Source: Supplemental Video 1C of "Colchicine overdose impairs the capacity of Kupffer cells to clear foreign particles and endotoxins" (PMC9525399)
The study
The authors use two-photon microscopy of intact livers in anaesthetised mice to ask how colchicine, a drug that binds tubulin and prevents microtubule formation, affects Kupffer cells. These are the resident macrophages of the liver and sit on the blood side of the endothelium lining the sinusoids (blood capillaries).

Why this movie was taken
It is the colchicine-treated counterpart of two control movies. It was recorded 6 h after colchicine; the dose for this movie is not stated. Red is a fluorescent anti-F4/80 antibody given intravenously, marking Kupffer cells. The caption does not explain the other colours; by the methods, green is probably Rhodamine 123 (mitochondrial membrane potential) and blue may be Hoechst (DNA). The white and cyan spots are not identified. Single panel, 52 frames; the printed clock runs from 0 to 17 min, so about 20 s per frame if evenly spaced. Scale bar 50 µm.

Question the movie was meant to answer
What shape do Kupffer cells have after colchicine, and how do their surface and position behave over time?

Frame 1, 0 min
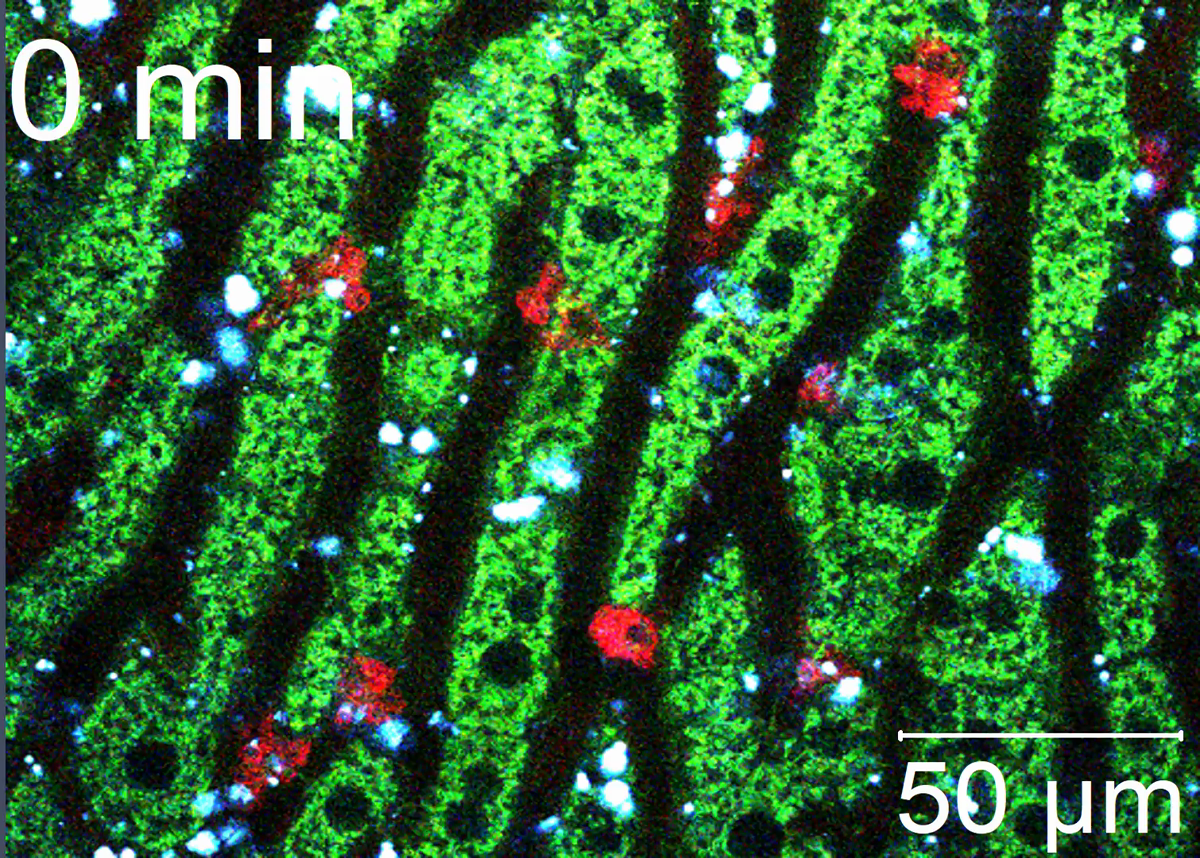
The liver tissue here consists of hepatocyte plates separated by sinusoids, with Kupffer cells on the blood side of the thin sinusoidal endothelium. From there they normally reach long processes into the flow to catch particles and microbes. Actin drives their surface ruffles and protrusions, while microtubules help hold extended shapes and carry vesicles. Colchicine blocks tubulin assembly, so the movie tests which of these behaviours survive 6 h later.

The hepatocytes look well energised: the probable Rhodamine 123 fills their cytoplasm in a granular mitochondrial pattern and spares round nuclei. Those nuclei are dark, so Hoechst is not visibly labelling them. The sinusoids are unlabelled, open channels about 10 µm wide.

Many F4/80-positive Kupffer cells are compact. One is nearly round, about 12 µm across, with a dark interior that could be its nucleus or a vacuole; another is clumped and lobed. Rounding is not uniform: one cell still stretches about 20 µm across a hepatocyte plate, ending in a small F4/80-lined ring, perhaps a bleb or a vesicle. The compactness fits lost microtubule support, but one optical section can cut processes off, and one time point cannot show motion. The bright spots may be vitamin A droplets in stellate cells.

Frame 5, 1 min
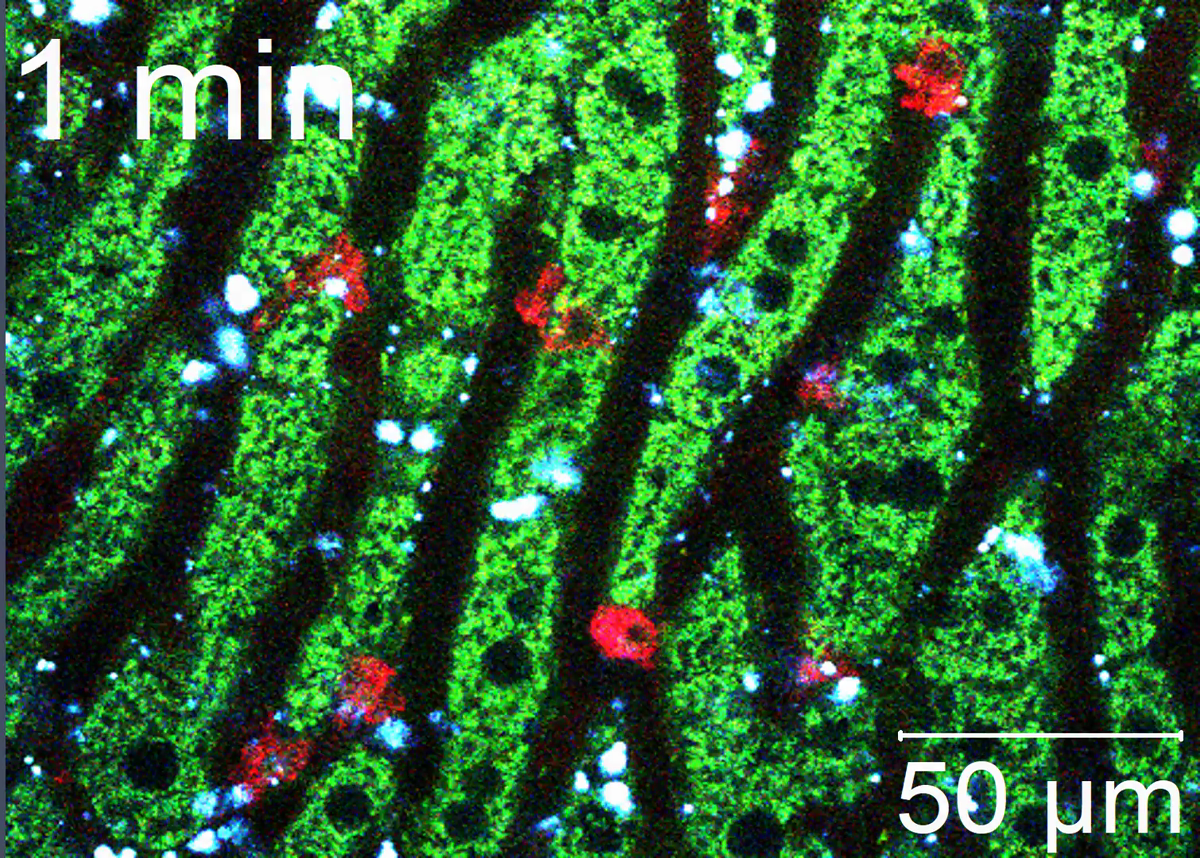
The Kupffer cells stay put and keep most of their outlines over this minute, so there is no migration and only local surface activity. The clearest event is in the stretched cell. The ring of about 4 µm at its end flattens and merges into a narrower lobe, while its thin extension across the hepatocyte plate persists. That speed would suit a bleb being pulled back by cortical actin and myosin, which need no microtubules. In other cells, microtubule loss even raises contractility by releasing GEF-H1, which activates RhoA (PMC7399486); whether that happens here is a guess.

The other cells show architecture that holds across the minute. The lobed cell has a rounded dark interior capped by F4/80. The central cell has two rounded lobes in the sinusoid, joined to a ring-like part against the hepatocyte plate. The nearly round cell keeps its shape, and the hepatocytes keep their mitochondrial signal.

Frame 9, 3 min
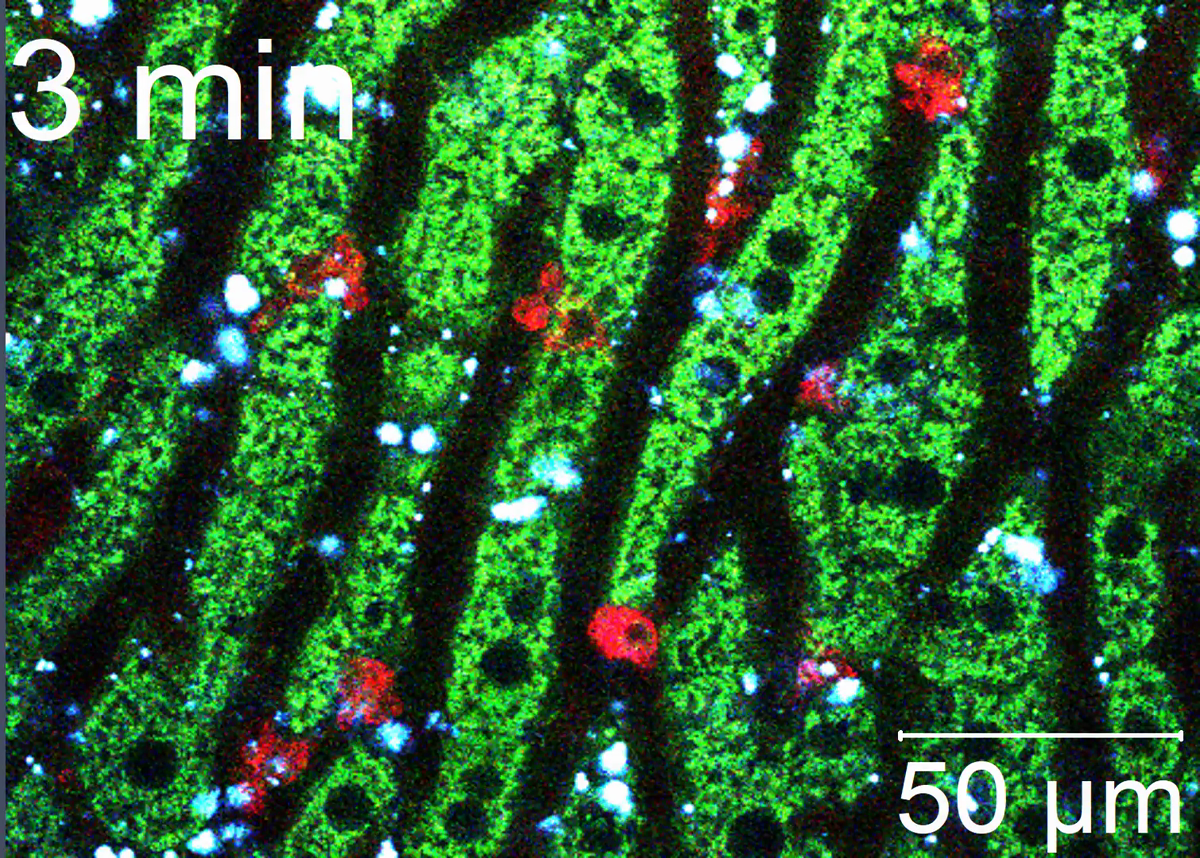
The Kupffer cells hold their places and change their outlines only slightly, so about 6 h into colchicine treatment their surfaces look quiet rather than busy. The central cell shows the clearest change: one of its two sinusoidal lobes fills out at its base and becomes rounder, its edge shifting by less than half a micrometre. This could be slow actin-driven swelling of the lobe, or a small change in the section. The F4/80-lined ring against the hepatocyte plate, roughly 9 µm across, stays in place; it could enclose a vacuole or the nucleus, or be a curved membrane fold cut in section.

The lobed cell keeps its rounded dark interior and its lobes. The stretched cell holds its bridge across the plate, which suggests that adhesion and actin, or colchicine-resistant microtubules, can support an extended shape. The nearly round cell stays compact.

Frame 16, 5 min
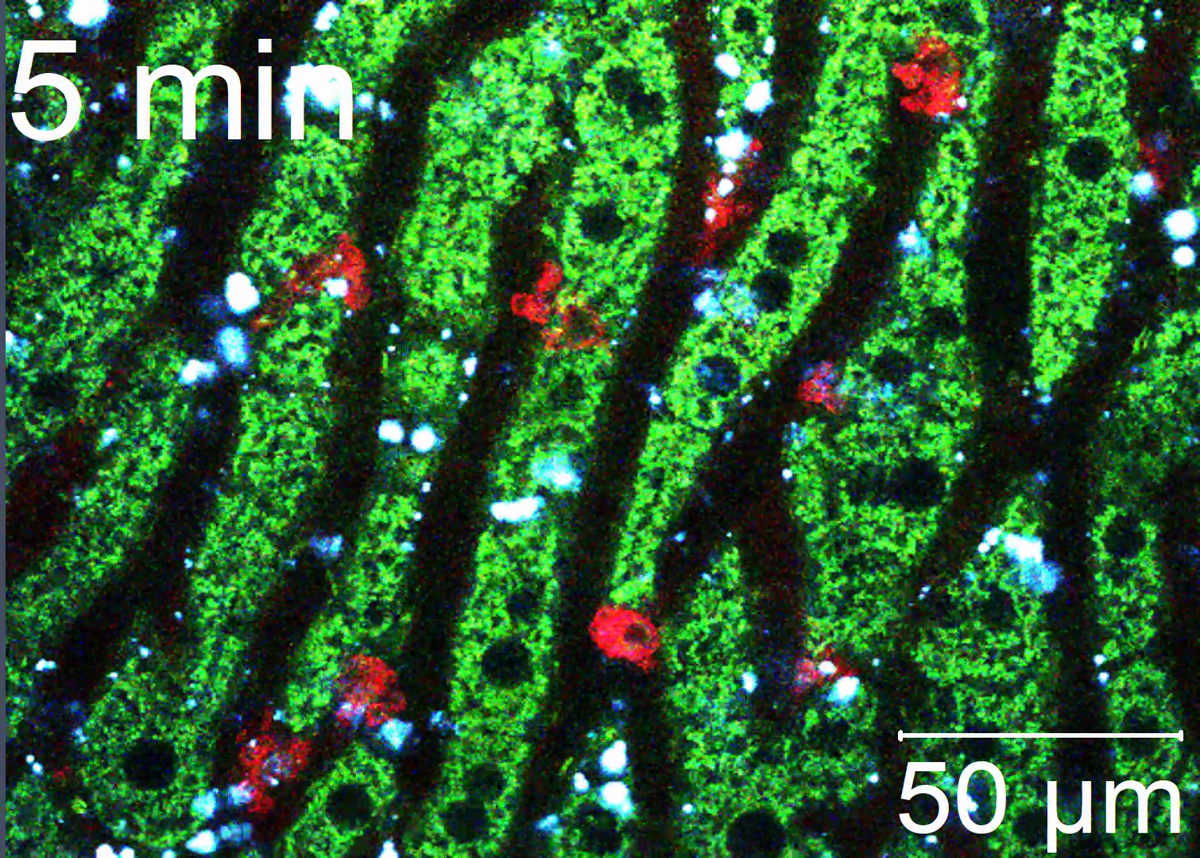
One Kupffer cell now makes a distinct protrusion: the cell with several rounded loops pushes out a blunt lobe about 3 µm across at around 4 min, and the lobe is still there at 5 min. Its body stays put, and neighbouring bright spots and hepatocyte nuclei barely change, so this is probably local actin-driven extension rather than focal drift. Cells in this tissue can therefore still protrude after colchicine, if only briefly and over short distances.

Elsewhere the changes are small. In the stretched cell, the lobe bulging into the sinusoid narrows slightly but does not disappear, and the bridge across the hepatocyte plate stays put. The central cell's filled lobe bulges roughly half a micrometre further into the sinusoid and shows a hollow near its tip. Its larger ring persists, which fits a nucleus or vacuole better than a passing membrane fold. The lobed cell keeps its dark interior and the nearly round cell stays compact.

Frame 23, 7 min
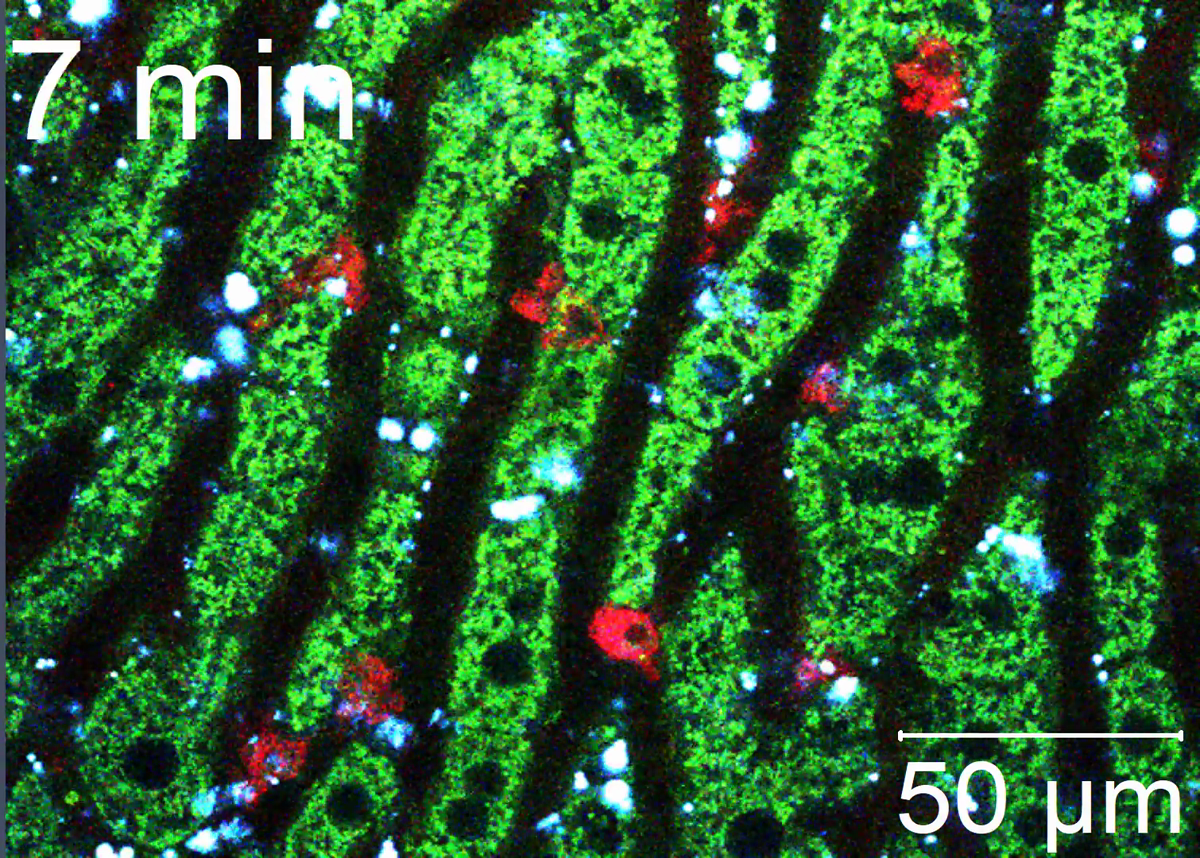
The nearly round Kupffer cell, until now the quietest, pushes out a short pointed process into the sinusoid. It appears within about 20–40 s at around 6 min, reaches roughly 2.5 µm beyond the earlier margin and is still there at 7 min, while the cell body stays put. So even a rounded cell can still protrude after colchicine, probably by actin polymerisation at its edge. Such short processes need little microtubule support, unlike long, stable ones. This cell's dark interior, nearly 4 µm across, keeps the same size and place, which suggests a nucleus or a lasting vacuole.

The looped cell does the opposite: its blunt lobe is gone by about 6 min, so that protrusion lasted only about 2 min. The central cell's two lobes stay separate, and the hollow in one of them and the ring against the plate both persist. The lobed cell keeps its dark interior. The stretched cell keeps its bridge across the plate and its sinusoidal lobe.

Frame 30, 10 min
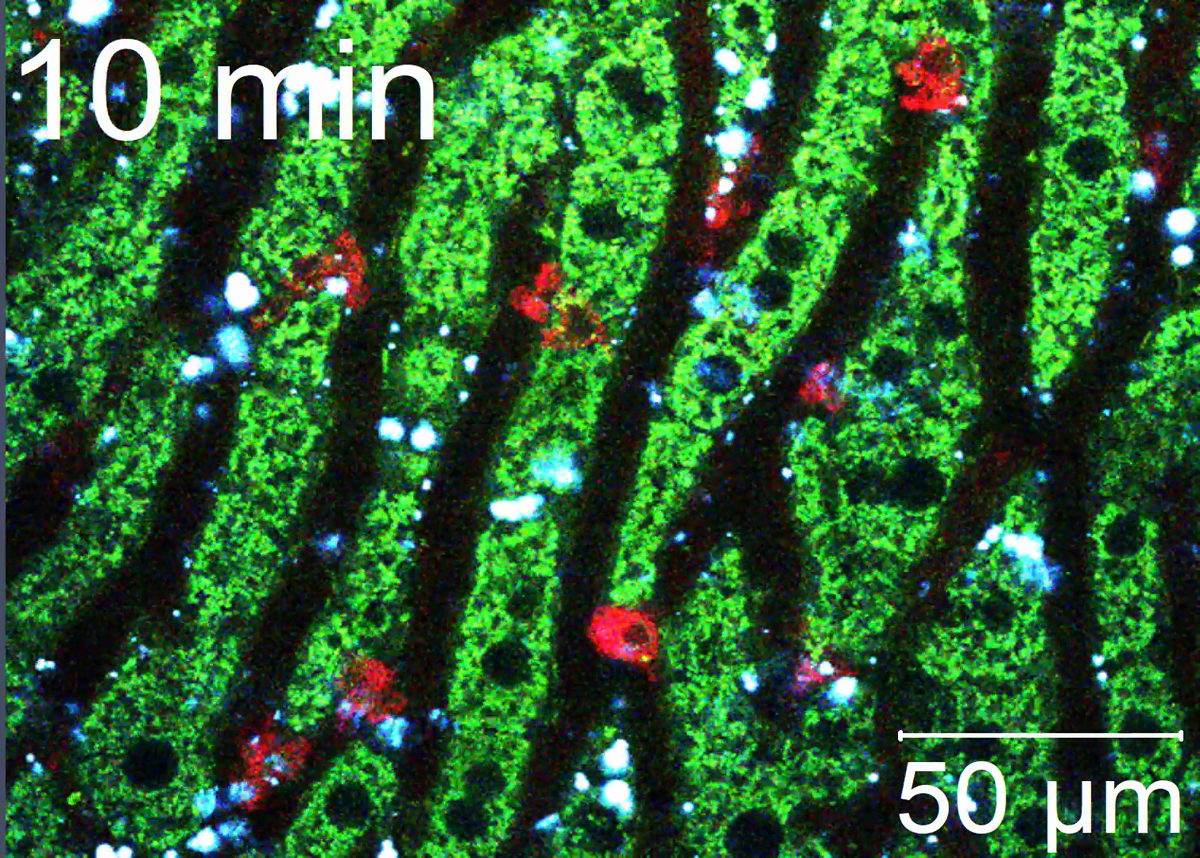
The nearly round Kupffer cell holds its pointed process: it becomes thinner and dimmer but at 10 min still reaches about 2 µm beyond the earlier margin. A process that survives at least 4 min without lengthening suggests that actin can support a short spike here, while nothing extends it into the long processes Kupffer cells normally show. The cell's body and dark interior do not change.

The lobed cell begins a slow retreat: one of its lobes shrinks by about a tenth while the rest keeps its outline, which could be gradual actomyosin retraction or a small change in the section. The central cell keeps its two sinusoidal lobes and its ring, and the stretched cell keeps its bridge across the hepatocyte plate.

An F4/80-channel particle about 2 µm wide appears for single frames in a nearby sinusoid and then at a branch point, probably cell debris or antibody aggregate carried in blood. Hepatocytes retain their granular mitochondrial signal, so there is no sign of acute loss of their membrane potential.

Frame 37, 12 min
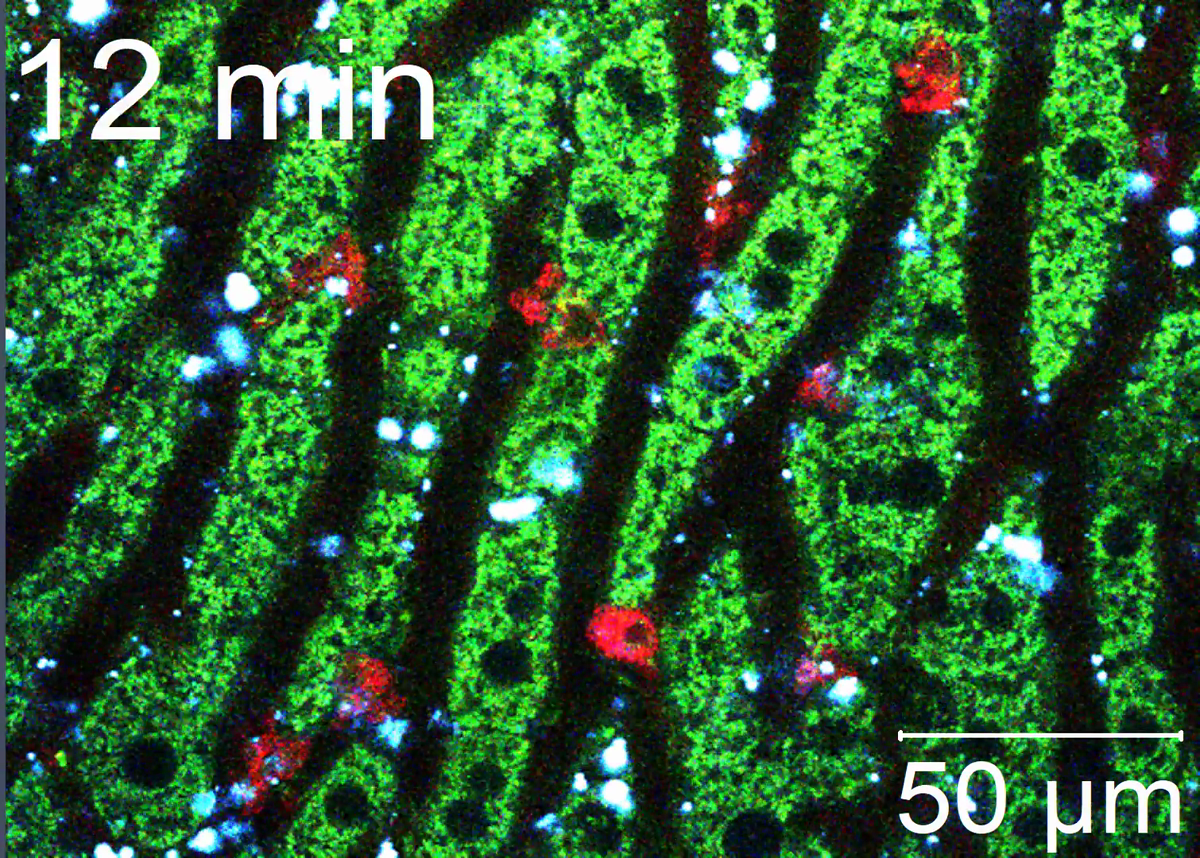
The Kupffer cells remain anchored and their outlines hardly change up to 12 min, so there is neither migration nor vigorous edge movement. The nearly round cell keeps its short process, now dimmer at the tip but still reaching about 2 µm beyond the earlier margin. A spike that has lasted about 6 min is a persistent small protrusion, not a rapidly cycling ruffle. Its fading could mean that it is thinning or tilting out of the section.

The central cell's two lobes and the ring against the hepatocyte plate all persist, so a lasting nucleus or vacuole inside the ring remains plausible. The lobed cell keeps its dark interior, and its retreating lobe changes little further. The stretched cell's bridge across the plate persists, and its sinusoidal end alters only slightly, supporting stable attachment despite colchicine treatment.

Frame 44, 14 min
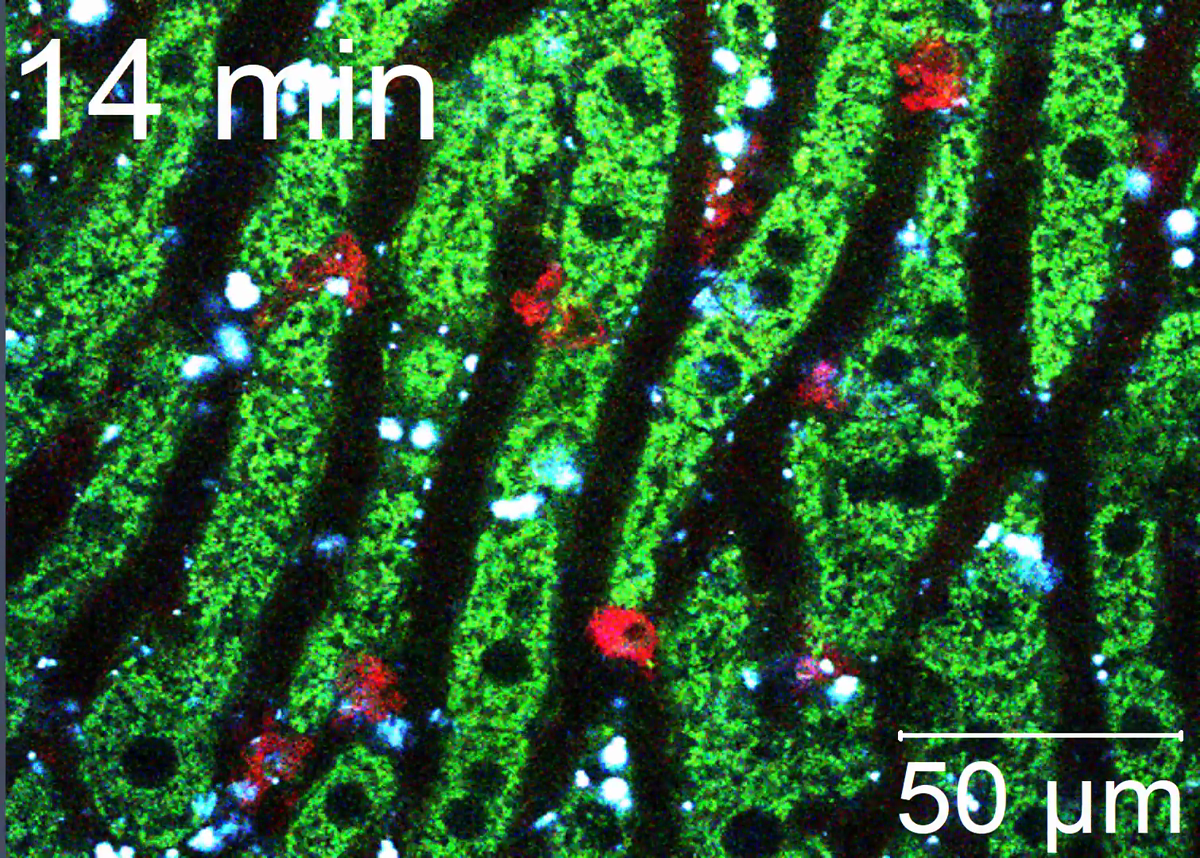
The Kupffer cells stay anchored with little edge movement, so at 14 min a compact, quiet state still prevails. The nearly round cell's short process becomes weakest at around 13 min and is clearer again by 14 min. This could be a small retraction and re-extension of under 1 µm, or the thin process moving in and out of the section. Its dark interior keeps the same place and size, which favours a lasting nucleus or vacuole over a fresh engulfment event.

The central cell's sinusoidal lobes keep their positions. The F4/80 around its ring is fainter, as is the stretched cell's bridge across the hepatocyte plate, while the nearly round cell stays bright; a slow focal change would explain fading in these thin, plate-embedded parts. The lobed cell keeps its dark interior and its reduced lobe. The bridge, though fainter, is still in place.

